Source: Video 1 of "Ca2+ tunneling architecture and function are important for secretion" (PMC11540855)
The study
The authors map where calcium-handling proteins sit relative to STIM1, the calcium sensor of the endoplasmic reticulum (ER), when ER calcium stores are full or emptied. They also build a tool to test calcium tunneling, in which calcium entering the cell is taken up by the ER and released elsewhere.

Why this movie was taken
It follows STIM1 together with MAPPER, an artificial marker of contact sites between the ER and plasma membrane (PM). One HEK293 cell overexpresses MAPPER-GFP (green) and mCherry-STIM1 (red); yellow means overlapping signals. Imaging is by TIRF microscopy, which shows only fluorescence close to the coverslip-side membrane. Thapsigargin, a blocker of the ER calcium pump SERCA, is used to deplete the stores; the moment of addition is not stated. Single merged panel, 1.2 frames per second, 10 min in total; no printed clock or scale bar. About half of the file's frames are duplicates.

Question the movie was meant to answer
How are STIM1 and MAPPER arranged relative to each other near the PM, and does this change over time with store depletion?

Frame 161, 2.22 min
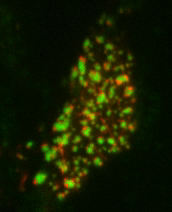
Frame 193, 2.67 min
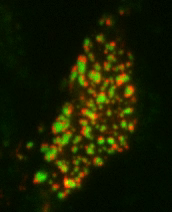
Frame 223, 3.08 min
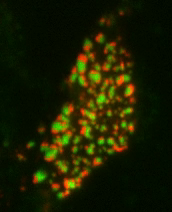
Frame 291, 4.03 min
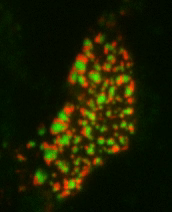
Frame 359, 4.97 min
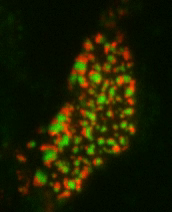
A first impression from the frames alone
STIM1 and MAPPER domains coarsen from speckles to bands to large blocks, as in two-dimensional demixing. Seen: at 2.0–2.67 min STIM1 appears as several small speckles and rims in and around the large MAPPER patches. By 3.1–4.0 min these become fewer, wider alternating STIM1 and MAPPER domains. By about 6.2 min one broad STIM1 block surrounds compact MAPPER cores. The notes describe exclusion and border exchange but not this change in length scale. Inference: many small domains turning into few large ones suggests coarsening of two incompatible protein lattices sharing one ER–plasma membrane gap, perhaps set by different gap widths. Continued STIM1 arrival until about 3.2 min could explain the early part, but not the growth after the plateau. ER remodelling remains an alternative.

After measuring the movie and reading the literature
STIM1 patches merge in one contact zone
In one contact zone of one cell, small STIM1 patches join into one large block beside the contact marker MAPPER, but most of the cell shows no such growth, so this looks like local rearrangement, not a general coarsening of two unmixing protein layers.

When ER calcium stores empty, STIM1 gathers at contacts between the ER and the plasma membrane. In this cell the artificial tether MAPPER already fills them. The first reader saw STIM1 in one large flank zone pass from speckles to bands to a block and proposed coarsening of two unmixing protein layers.

First, the limits. This is one zone in one cell. Only 1 of 12 tiles, the one holding this zone, shows a widening above 1 px; 8 of 12 become narrower. The ER is not labelled and gap width is not measured, so the cause is untested. Whether large contacts behave differently from small ones could not be decided.

The sequence itself is real. From 3.3 to 6.2 min the mean width of STIM1 domains in the zone rises from 3.22 to 4.47 px and their number falls from 8 to 4, then growth stops. Thresholds agree, the width measure responds to synthetic coarsening, and interior domains in the same frames do not widen, so blur does not explain it. Scaling the later image to the earlier signal leaves about 70% of the rise, so patches consolidate beyond what arrival gives. Merges exceed splits in the tight box, 5 to 3, but the excess is small, vanishes at the lowest threshold, and birth and death counts depend on the settings.

The general interpretation fares less well. MAPPER domains keep their width and number, and two MAPPER cores touch and part again. The mixture is not closed: STIM1 in the zone rises by 8-14% while the cell total is flat, MAPPER falls, and the contact spreads by 9%. Outside the zone width is unchanged, with a small rise on the rest of the flank. An autocorrelation measure hardly moved. In Video 2 STIM1 clusters consolidate slightly, but it offers no comparable zone.

I favour local consolidation of STIM1 in an expanding, deforming contact sheet, with some arrival and displacement of MAPPER (about 65%). Demixing with coarsening in this zone remains possible (about 18%).

The paper reports that STIM1 pushes MAPPER into a separate subdomain and shows it in stills; in what I read it does not follow domain size. The nearest paper, PMC8995094, already describes enlarged cortical ER and proposes STIM-ORAI confinement to its edge; STIM1 cluster enlargement is also known. What is left as new is the joining of patches in one zone. A test would image an ER marker with both proteins in several cells.

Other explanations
1. Coarsening of incompatible STIM1 and MAPPER phases.
For: sharp borders; zone red-green correlation falls from 0.86 to about 0.1-0.2; patches merge; most of the width rise survives signal matching.
Against: MAPPER domains do not grow and its cores join and part; 8 of 12 tiles narrow; merges and splits balance in the wider flank, which includes the zone (24/25), and in the interior (25/31). A contact-by-contact test of zone size was inconclusive: segmentation fused much of the cell into one region and left five contacts. About 18%.

2. Changed STIM1/MAPPER proportion or arrival alone.
For: proportion does change; one small contact at the lower left widens 2.64 to 4.31 px with one domain throughout as its STIM1 signal rises 44%, growth without merging.
Against: in the main zone about 70% of the rise survives signal matching. About 5% as sole cause.

3. Artefact of blur, drift, compression or threshold.
Against: several thresholds and odd/even frames agree; interior domains do not widen in the same frames. For: the outer edge dims after about 6 min, and birth, death and merge counts depend on settings. About 3%.

4. Domains set by gap width: not testable here. Against: MAPPER-S separates equally. For: the longer tether Sec22 colocalizes with STIM1 and longer linkers favour STIM1.

The remaining 9% or so is unassigned.

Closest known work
Nearest: PMC8995094 (Henry 2022; opened, passages). MAPPERs and E-Syts in HEK-293T cells enlarge cortical ER on thapsigargin; STIM-ORAI is proposed to be confined to the edge of enlarged sheets. Same tether and kind of cell; differs in using electron microscopy at set times. What is left as new: the time course of STIM1 patches joining in one zone.

PMC11540855 (source; passages and Figs 3, 4, S5, S6, S7 opened): same movie and segregation; no time course of domain size found.

PMC4406124 (opened, passages): thapsigargin enlarges YFP-STIM1 clusters, requiring the lysine-rich tail. Same growth; no MAPPER or merging.

PMC6408583 (opened, passages): STIM1 rearranges into rings around E-Syt1 puncta on calcium re-entry. One protein encloses another; different tether, trigger and scale.

PMC13523554 (opened, passages): STIM1 recruitment rises with linker length, MAPPER is recruited at all lengths. Bears on the gap idea only.

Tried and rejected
A low total-intensity mask merged nearly all STIM1 into one component. Masked autocorrelation of the red fraction hardly moved (3.43 to 3.79 px, 3.3 to 6.7 min); this null goes against the finding, though the measure mixes zone outline with domain size. The bottom-left box missed part of its patch and was not used. A kymograph alone shows the middle STIM1 band vanishing at about 4.7 min and returning at 6.2 min; the strip shows it displaced sideways round a MAPPER core. Granulometry did not follow the synthetic length scale. The claim that the block formed with no births or deaths was dropped as general: it holds in one box and setting and not in a wider box. Size dependence of contacts could not be decided.

